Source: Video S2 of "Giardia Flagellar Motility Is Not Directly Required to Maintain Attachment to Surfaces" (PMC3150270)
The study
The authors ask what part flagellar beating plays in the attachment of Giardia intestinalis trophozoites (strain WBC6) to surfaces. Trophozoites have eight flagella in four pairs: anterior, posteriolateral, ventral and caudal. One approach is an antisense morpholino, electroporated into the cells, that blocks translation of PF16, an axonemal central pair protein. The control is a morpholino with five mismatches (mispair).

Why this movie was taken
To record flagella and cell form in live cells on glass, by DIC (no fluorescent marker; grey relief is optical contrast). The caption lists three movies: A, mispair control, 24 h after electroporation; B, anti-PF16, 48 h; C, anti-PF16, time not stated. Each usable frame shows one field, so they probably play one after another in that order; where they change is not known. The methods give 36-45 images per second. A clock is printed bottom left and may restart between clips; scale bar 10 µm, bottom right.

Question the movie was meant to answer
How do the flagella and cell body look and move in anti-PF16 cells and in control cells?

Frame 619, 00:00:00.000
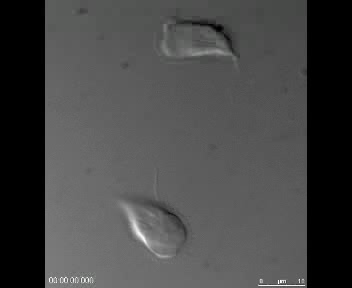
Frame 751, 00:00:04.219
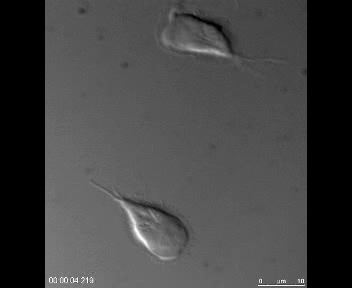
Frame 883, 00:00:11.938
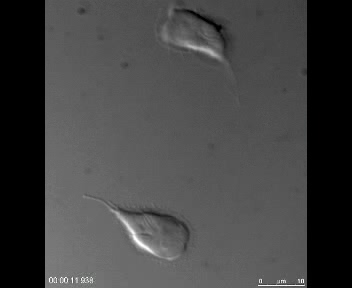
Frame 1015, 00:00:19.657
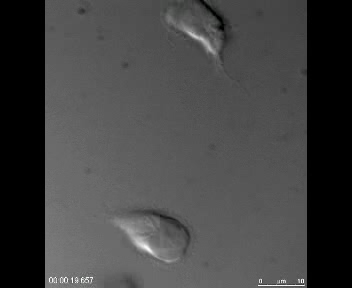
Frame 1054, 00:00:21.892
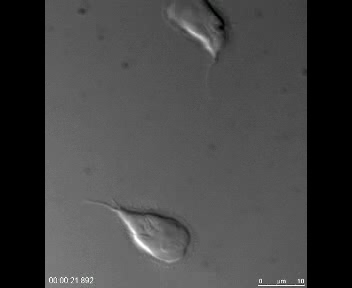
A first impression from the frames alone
Repeated tail lifts around a nearly fixed front, with the longest lift late in the record. Seen: the tail blurs and sharpens about a dozen times while the front and the neighbouring cell stay sharp. Most early lifts last under half a second, but one lasts about 1.4 s (16.1-17.5 s). No control cell shows such repeated lifting. Established: caudal axonemes and their associated microtubules have been linked to tail flexion. Inference: dorsal flexion does not need normal PF16 levels, and weak ventral beating might even release it, for example by removing a force that holds the posterior down. Repeated failed detachment or a search for footing is also possible.

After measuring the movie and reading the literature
A knockdown Giardia cell keeps lifting its tail
One of three Giardia cells filmed after a treatment meant to weaken their flagella repeatedly swung its tail out of focus and back, 12 times in 22 seconds, while its front stayed nearly in place; nothing shows that the treatment causes this.

The tests that would settle this finding could not be run: there is no side view, no PF16 level for this cell, and no image of its contact with the glass. What follows rests on one cell.

A Giardia trophozoite grips a surface with the disc under its front half and trails a narrow tail. In the last clip, from a culture treated with anti-PF16 morpholino, the lower cell repeatedly throws its tail out of focus and brings it back. Tail sharpness drops in 12 episodes in 21.9 s, all under 0.6 s except one of 1.5 s starting at 16.0 s. In those frames the neighbouring cell and background specks keep their sharpness, and the front is on average within 0.1 pixel of its place between lifts, although it shifts slowly by up to 2.85 pixels over the clip. So the microscope did not refocus. Blur grows smoothly from front to tail, as expected from a body bending, or rocking, about its front. That the tail goes away from the glass is inferred.

None of three mispair cells, scored for 14.6 s each, shows such episodes, and artificial blur of this strength would have been caught. But neither do the other two anti-PF16 cells, one of which moved and was judged only from raw sharpness. One of three against none of three says nothing about the treatment. One control tail tip is soft throughout. Three other movies give no clear repeat, and two of them are TIRF, which cannot.

The first reader's modest inference survives only in narrow form: flexion, if that is what this is, was possible in one treated cell. 'Does not need normal PF16' is not shown, since about a third of tagged protein remained in the population. Release by weak ventral beating finds no support: groove motion is not lower before lifts and tends to go with more lifting (rho 0.53, p 0.12), although 8.5 Hz sampling cannot resolve beats. A curled caudal flagellum precedes 2 of 11 onsets. The late long lift is one event, followed by two short ones.

The paper (PMC3150270) reports that at 48 h many cells showed 'dorsal flexion paralysis which could result in detachment', and that whether dorsal tail abduction causes detachment remains untested. This clip's time is not stated and its caption does not mention lifting, so the cell need not contradict them. Figures 1, 2, 4, 5 and S1 do not show lifting; Figure 3, on another strain, was not opened. What is left as new is a count of 12 returning lifts in one treated cell that did not leave in 22 s. Tail flexion itself is, to my recollection, long described in untreated cells. I score it as a new case of a known behaviour.

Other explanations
1. Whole-cell vertical drift or stage focus change: about 2%. Against: neighbour and specks unchanged in lift frames, front displacement under 0.1 px on average.
2. Rigid rocking of a partly attached cell about its front: about 17%, not excluded. For: smooth sharpness decline with no clear hinge; the front makes small shifts of up to 1.75 px. Against: front edge stays sharp, with no consistent shift on lifting.
3. Passive lifting by strokes of free caudal or posteriolateral flagella: about 5% as sole cause. For: caudal flagellum curls before the 7.25 and 9.48 s onsets. Against: little or no curl before the other 9 of 11 onsets viewed (by eye); a 1.5 s hold is long for a beat.
4. Compression artefact: about 1%. Blocks are visible at some onsets, but the long blurred state persists for 13 samples.
Separate questions of cause, not exclusive of the above: rate raised by PF16 loss or ventral weakness, about 10%, with 1 of 3 treated against 0 of 3 control cells uninformative; failed detachment or search for footing, untested, and the cell does not leave within 22 s.

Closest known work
PMC3150270 (opened, source) is the nearest: it names dorsal flexion paralysis at 48 h and dorsal tail abduction as an untested cause of detachment. Same: dorsal tail movement after anti-PF16. Differs: paralysis is reported, while this one cell lifts and lowers its tail 12 times; as this clip's time is not stated, the two need not conflict. Left as new: only the count and timing of lifts in one treated cell.
PMC8986099 (opened by keyword): flexion of the disc overlap zone during detachment. Differs: disc region, not tail.
PMC6992383, PMC4931700, PMC3243723, PMC3439489 (opened by keyword): flagellar and disc structure; no tail flexion found.
From memory, not opened: Carvalho and Monteiro-Leal 2004 (caudal complex and motility) and Lenaghan 2011 (high-speed imaging), leads suggesting tail flexion is already described in untreated cells. The older motility papers did not appear in the searches.

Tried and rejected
Focus drift (specks and neighbour stable in lift frames). Regular rhythm (interval CV 0.46). Drop in ventral groove motion before lifts (not found; sampling too slow to decide). Caudal curl as trigger (2 of 11 onsets by eye). Trend to longer lifts late: one 1.5 s event, then two of 0.35 s. Clip B hits: baseline step and one sample. TIRF movies as a repeat test: cannot report lift height.

